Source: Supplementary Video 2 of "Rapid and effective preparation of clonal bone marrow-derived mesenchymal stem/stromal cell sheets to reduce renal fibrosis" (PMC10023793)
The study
The authors make transplantable cell sheets from clonal human bone marrow-derived mesenchymal stem/stromal cells (cBMSCs). They compare cells used straight from a frozen cell bank ("freeze-thawed") with cells from the same line that were thawed earlier, passaged twice in culture and then harvested ("freshly harvested"), both used at passage 10.

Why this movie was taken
Sheet making depends on how cells settle on the dish, so live cells were filmed during initial adhesion after seeding. This movie shows the freeze-thawed cells; a companion movie shows the freshly harvested ones. Cells were plated as a single-cell suspension on a 35-mm tissue culture treated dish and imaged in a stage-top incubator. It is a single greyscale transmitted-light view with no fluorescent marker. The frames are labelled 10x, with a 100 µm scale bar; the first is marked t=0. The frame interval and total duration are not stated; the paper's separate fixed-time adhesion counts cover 15 to 60 min.

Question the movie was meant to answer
How do freeze-thawed cells behave on the dish during the initial period after seeding?

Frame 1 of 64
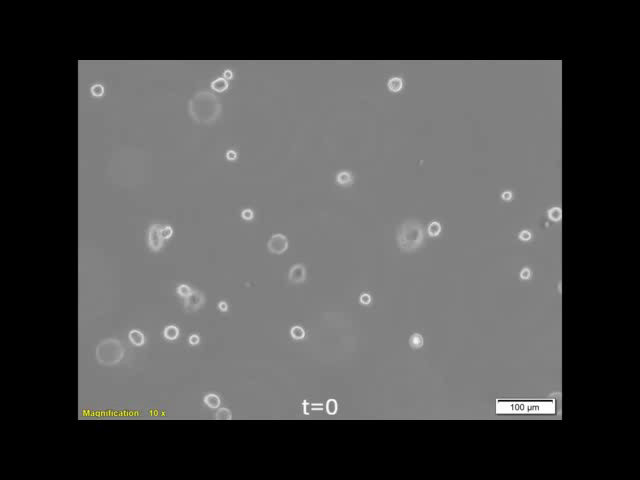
These are clonal human marrow stromal cells straight from the frozen bank, now single cells that must re-attach to survive and form a sheet. A suspended mesenchymal cell is held round by cortical actomyosin tension. In adherent cells generally, integrins bind fibronectin and vitronectin adsorbed from serum onto the plastic, then talin, vinculin and focal adhesion kinase gather at the contacts, and Rac- and Arp2/3-driven actin pushes out a lamellipodium that flattens the cell. Freezing and thawing can disturb membrane, cytoskeleton and surface receptors, so the film asks how readily bank-thawed cells go through settling, gripping and spreading; none of these molecules is labelled, so only shape and movement report on them.

At t=0 the population is still in the suspended state. Nearly every sharp cell is a round or slightly oval, phase-bright body roughly 15–30 µm across, with no lamella or spindle process, so cortical tension still dominates. The faint, enlarged rings are probably cells above the focal plane, still sinking. Size varies widely, and the smallest bodies could be shrunken or damaged cells; one has a uniquely bright centre, possibly dying, though focus could also explain it. A few touch in pairs, but roundness alone cannot show who has attached.

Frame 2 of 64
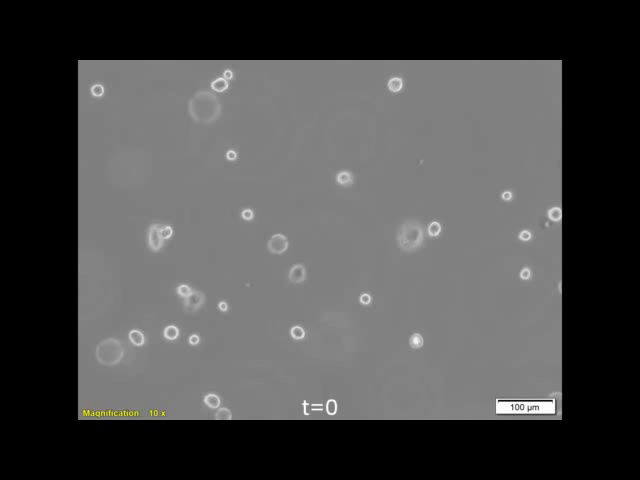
The cells show no visible change: each is still round or slightly oval, in the same place and without a lamella, so none has begun to spread.

The suspended-looking cells are the most informative. A free mesenchymal cell about 20 µm across should sink roughly ten micrometres per second and drift with any convection, yet even the large, blurred rings keep the same position, size and focus. Together with the label still reading t=0, this suggests that the opening image is being held, or that almost no time has passed. The stillness therefore cannot be taken as firm attachment, nor as a delay in spreading caused by freezing. The cell with the bright centre is also unchanged, leaving its viability unresolved.

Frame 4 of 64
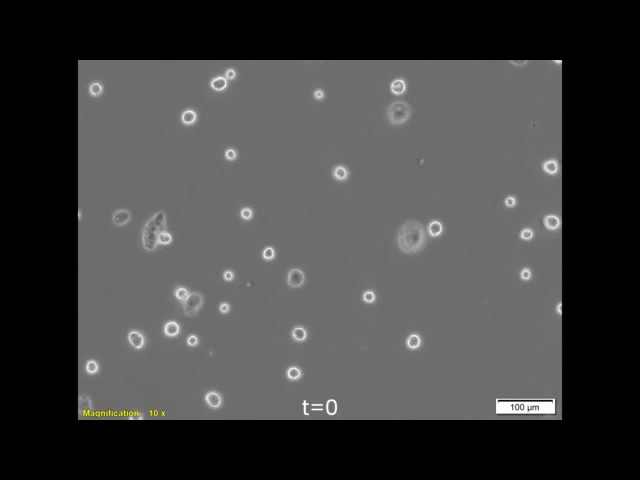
Settling is now largely complete, and nearly all the cells that have landed are still round. The smooth, diffuse rings have gone and sharp round cells lie near several of their positions, as expected if floating cells sank onto the plastic, though the jump prevents certain matching. Most already settled cells have shifted only slightly, so they are at rest, perhaps weakly held.

The elongated cell touching a small round partner is now a larger, grey, granular crescent, nearly 70 µm long against roughly 50 µm before, although sharper focus exaggerates the change. It and about five other bodies are pale and lack the bright halo of their neighbours. A cell loses its halo when it thins by spreading, but also when its membrane leaks and it swells. None of these pale bodies has a fringe or lamella and three of them were already pale at the start, so thaw damage is at least as likely as early spreading.

The bright-centred cell now looks like its neighbours, favouring focus over death. The t=0 label cannot time the change, because the clock trails this new picture, which belongs to t=5.

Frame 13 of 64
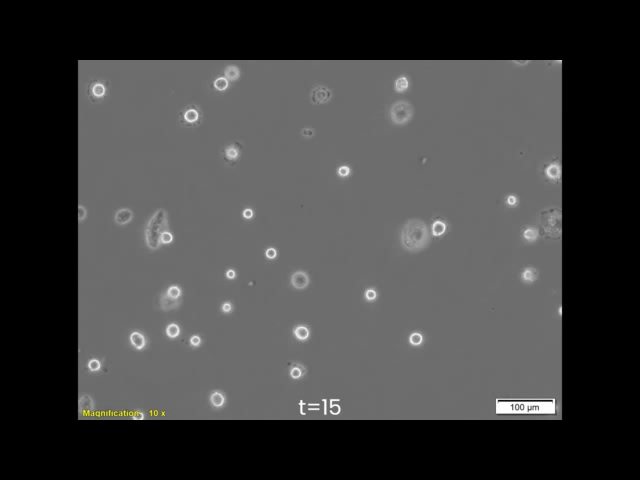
A minority of the freeze-thawed cells, about nine of 28 bright ones, are starting to spread, while most stay round, so the population responds unevenly. The label reads t=15, presumably minutes, but the clock trails each new picture by a frame, so this is about t=20. A small bright cell near the upper edge and a larger one at the right edge lost their halos between t=5 and t=10 and became broad, granular discs, roughly 40 µm across or more, with irregular, dotted margins. Later, several cells that are still bright gain faint fringes and dark spots around the base. These are probably blebs and first lamellipodia probing the plastic in all directions, before any front–rear polarity. Abrupt loss of brightness could instead mean membrane rupture; continued margin growth would argue against that.

The smaller cell of the pair at the upper left shows that alternative: between t=15 and t=20 it swells into a smooth, pale disc with no fringe, probably because its membrane failed. The crescent cell and large pale discs have barely changed, and the pale oval body near the middle merely rounds up, so paleness here does not mean spreading. One faint cell shifted around its bright partner, so it is probably weakly anchored.

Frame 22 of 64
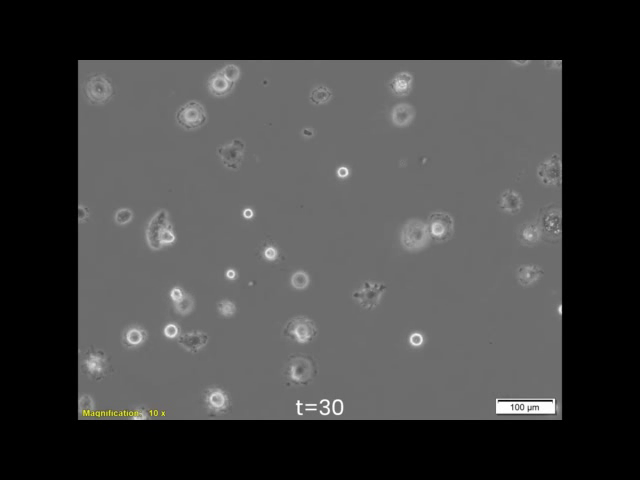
Spreading has become the majority behaviour by about t=30–35, with roughly 22 of 28 bright cells now fringed or flattened against nine at the previous note, so most of these thawed cells can grip and flatten, only at different start times. Cells already fringed then generally advanced, supporting the fringe as an early adhesive margin. Once a cell commits, it changes within about 5–10 minutes: a small round cell in the lower left was still tall at t=20, a granular patch at t=25 and a ragged polygon in this picture, whose clock reads t=30 but trails it by a frame. Such a lag then burst would fit integrin contacts accumulating until Rac-driven actin outpaces cortical tension. Others keep a bright, tall centre inside a broad lamella, so their edges flatten before the body.

Continued margin growth argues against rupture for these cells, though the early spreader near the upper edge has barely enlarged. Three now look angular or spiky, probably because their edges are held at discrete points. About six bright cells remain round, and the large pale discs are inert, making thaw damage more plausible. The faint body still shifts around its partner, so it is poorly anchored.

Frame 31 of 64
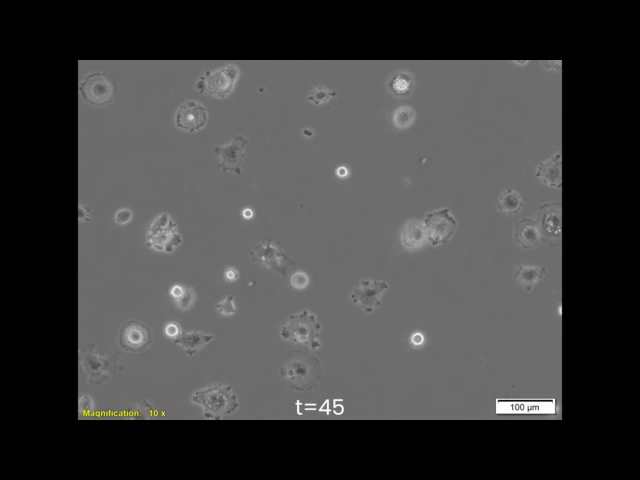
The spreading cells now advance in two ways, while the late starters catch up. The round-bodied cell at the lower left pushes out an almost even skirt, from a patchy fringe to about 55 µm across, under a still-tall centre. This suggests broad actin-driven protrusion before the cortex relaxes. Others form ragged, multi-cornered edges, probably pulled inward by actomyosin between separate anchored points. The central round cell held its height until about t=40, then flattened abruptly, repeating the lag-then-burst.

The crescent's bright partner flattens too, and its lobed margin emerges beside the crescent, which keeps its outline on top of it. The partner was therefore delayed, while nothing shows the crescent itself spreading. The large pale disc's bright neighbour likewise loses its tall centre and gains a continuous dark rim, while the disc barely changes, keeping thaw damage plausible there. The early spreader near the upper edge has drawn out pointed ends, which argues against simple rupture. A few cells are tapering, possibly the first polarity, but direction is not yet established.

Several small round cells remain unspread, though one has gained a faint fringe.

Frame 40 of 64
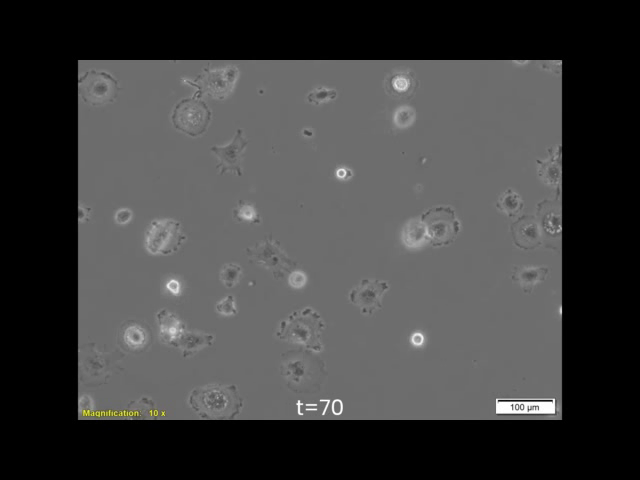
Spreading now reaches the late starters, while cells already flat begin to reshape. Three small round cells commit in sequence: one near the central spread cell flattens at t=55–60, one touching a tapered neighbour gains a fringe at t=55 and is a ragged patch by t=70, and another follows at t=60–70. Their delay was therefore not lost ability, consistent with slow recovery of adhesion or cortical relaxation. The clock steps straight from 60 to 70, so times from here may run five minutes late.

The crescent's partner smooths into a broader sheet after t=50, so its knobs were probably blebs or ruffles giving way to lamella. A round cell near the upper left loses its tall centre and becomes a disc about 65 µm wide. The early angular spreader below that disc draws out long corners with inward-curved edges, as contractile tension between anchored tips would produce; the disc's upper neighbour extends thin processes toward it.

The faint, shifting body cannot be seen at t=70, while its bright partner turns angular. It may have swung over or under the partner or out of focus rather than left. A few cells stay round, and the pale oval beside the crescent remains unspread.

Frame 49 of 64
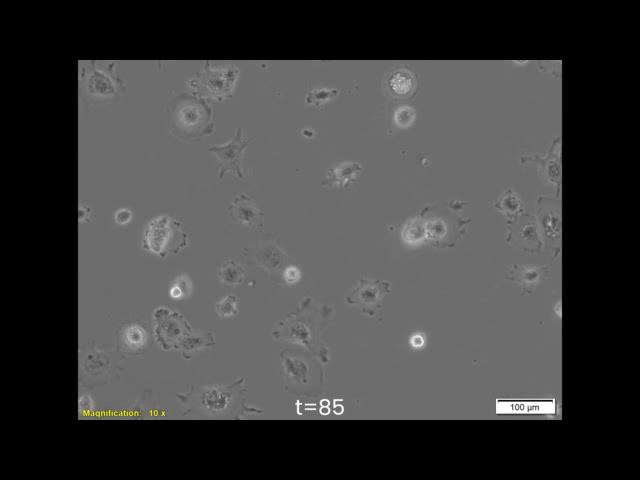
The population is passing from spreading evenly to choosing sides, while the last cells still join. Several early spreaders trade their rounded, knobbed margins for a few long corners. The large cell at the bottom reaches out thin processes by t=85, the disc in the upper-left corner turns spiky, and the right-edge cell sends out a long arm. The flattened neighbour of the large pale disc breaks its continuous rim into separate ruffled points by t=85 as its body thickens again. Probably protrusion now persists only at some anchored sites while actomyosin draws in the edge between them, the usual prelude to a mesenchymal spindle, though no front is yet established.

Late starters repeat the lag-then-burst: the small round cell above the centre stays tall until about t=80, then is a ragged patch at t=85. Another, fringed at t=70, loses its tall centre by t=75, then widens.

A pale round body near the middle, still until t=60, has been displaced by about 15 µm toward the flat cell whose margin had reached it, probably because that cell adheres to it and pulls.

The faint shifting body is again visible beside its partner at t=75; it may be a clinging damaged cell or the partner's own large bleb. Only two bright cells remain unspread, with the pale oval beside the crescent and several other pale bodies.

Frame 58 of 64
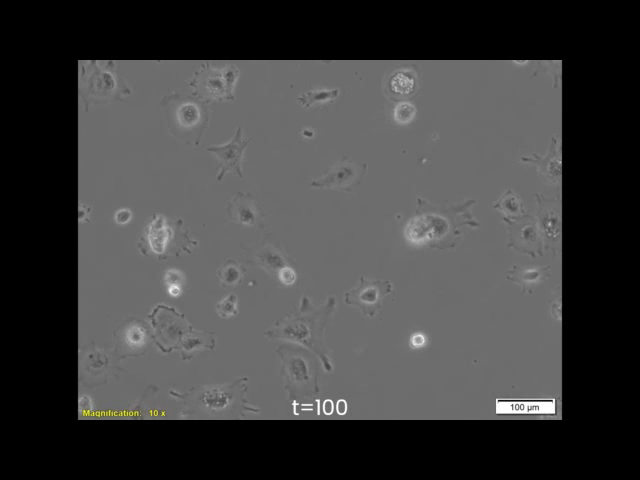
The spread cells are now acquiring a long axis, and one recent starter does so within minutes. The cell above the centre, still a ragged, bright patch at t=85, loses its height by t=90, draws out a pointed end by t=95 and is a smooth teardrop about 90 µm long at t=100. Probably protrusion persists at the broad end while actomyosin narrows the other. Its nucleus barely advances, so this is polarised shape without demonstrated migration. A late start therefore did not slow its later shaping.

The large cell above the bottom edge sharpens its corners into long arms with inward-curved sides, one extending along its neighbour. The cell joined to the tapered one instead replaces separate knobs with a continuous dark rim over a flatter body, consistent with ruffles merging into a lamella.

The pale round body near the middle moves another 13 µm or so against its flat neighbour by t=95, then back about 3 µm, deforming as it goes. It has covered some 30 µm since t=60 without spreading, so the neighbour probably drags it. The faint body still swings around its partner, so it too is weakly held. Only two bright round cells persist; most of the unspread minority are pale bodies.

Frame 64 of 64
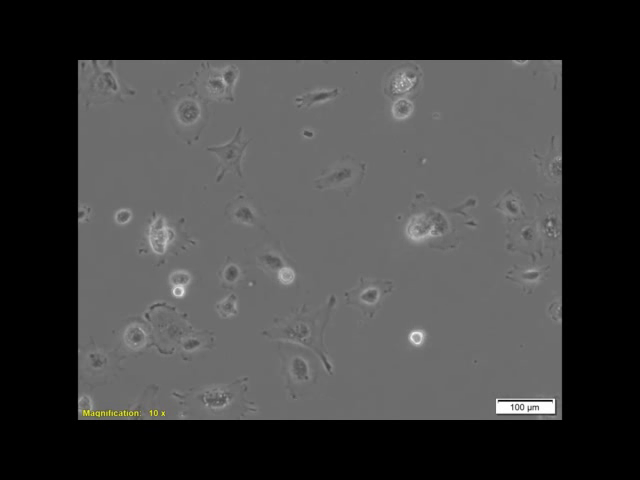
By the end, the freeze-thawed cells are pruning and remodelling protrusions more than gaining new spreaders. The large cell above the bottom edge withdraws the middle of its three arms but keeps the longest, whose tip slides a little further along its neighbour. The right-edge cell pulls back its sideways arm by about 20 µm. Probably poorly anchored protrusions lose to actomyosin tension while those with stronger adhesions persist. The teardrop above the centre also blunts its pointed end without advancing, so its long axis has not become directed movement. The early spreader near the upper edge goes the other way and lengthens, keeping thin fingers at one end.

The two skirted cells on the left lose much of their bright central halo, so their bodies are finally flattening after their edges. The dark-rimmed cell pushes its rim toward one of them.

The small bright cell with the faint partner turns oval at t=105, then round again, so it can still deform without spreading. It and one other are the only bright round cells left; the remaining unspread bodies, including the pale oval beside the crescent, were already pale when they settled. Most cells have therefore adhered and spread, though asynchronously.

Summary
These freeze-thawed stromal cells re-attach by sinking, gripping the plastic and pushing out a thin margin before the cell body flattens. In other adherent cells, integrin contacts support Rac-driven actin protrusion while cortical actomyosin relaxes; no molecule is labelled here.

The movie is 22 pictures labelled about 5 apart (presumably minutes), most of them held for three frames; up to t=50 the clock trails each new picture by a frame, and it skips 65. Floating cells had settled by t=5. By t=20 about nine of 28 bright cells had lost their halo or gained fringes, and by t=30–35 most had. Each cell waited a variable time, then usually flattened within 5–10 minutes. Some grew an even skirt around a tall centre, others a ragged, many-pointed edge. Four cells still round at t=45 were spread by t=85. Early spreaders drew out corners from about t=50–60; from t=75 to the end, just after t=105, arms and tapered ends became common and some were withdrawn, probably because contraction removed weakly anchored protrusions. Two bright cells never spread, nor did about six bodies that were pale once settled. I saw no clear migration, and early elongation did not become directed movement.

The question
Most freeze-thawed cells settle, adhere and spread on the dish within the filmed period, but asynchronously. They are round in frame 1, mostly settled by frame 4, starting to spread by frame 13 (t=15–20), and mostly spreading by frame 22 (t=30–35). Frames 31 and 49 (t=45–50, t=85) capture the late starters, and frame 64 shows broad, angular or elongated cells alongside two bright round ones and several pale bodies.

The movie answers clearly how this field behaves, but the question only partly. Spreading shows adhesion, whereas roundness does not show its absence, so attachment cannot be counted. In the companion movie of freshly harvested cells, about 11 of 30 cells are still round and bright at t=105, against two of 29 here, while that field begins with only about one pale body against six. These fields therefore give no sign that freezing slows the spreading of intact cells, but hint at more damaged ones. One field each cannot decide it, and other marrow stromal cells adhered less well in the first hours after thawing (PMC7734731).

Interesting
First, the waiting time varies far more than the flattening itself: some cells commit by t=10, others near t=80. In fibroblasts and cancer cells, a fast spreading phase of 5–20 minutes precedes a slow one (PMC6310885), so the variable step here is the wait. It could reflect a threshold, such as recovery of surface integrins or cortical relaxation, in a clonal line. I am fairly confident of the pattern, not the cause. Track lag and spreading rate per cell while imaging integrin β1 activation and actin, with a cell-cycle reporter.

Second, halo at landing predicts fate: about 26 of 28 bright cells spread, and none of six pale bodies formed a margin of its own. One small bright cell swelled and paled at t=15–20 without a fringe. Pale bodies are probably leaky, thaw-damaged cells. Confidence is moderate. Add a membrane-impermeant dye and annexin V from the start.

Third, spread cells hold and move pale neighbours. A pale round body stayed still until a flat cell's margin reached it, then moved about 30 µm toward that cell between t=60 and t=95; the large pale disc and the swollen small cell end up merged in outline with spread neighbours. Spread cells may drag, or begin engulfing, damaged cells, though several pairs already touched at the start. Confidence is moderate for the pulling, low for engulfment. Label the membranes of the two partners differently and take confocal stacks.

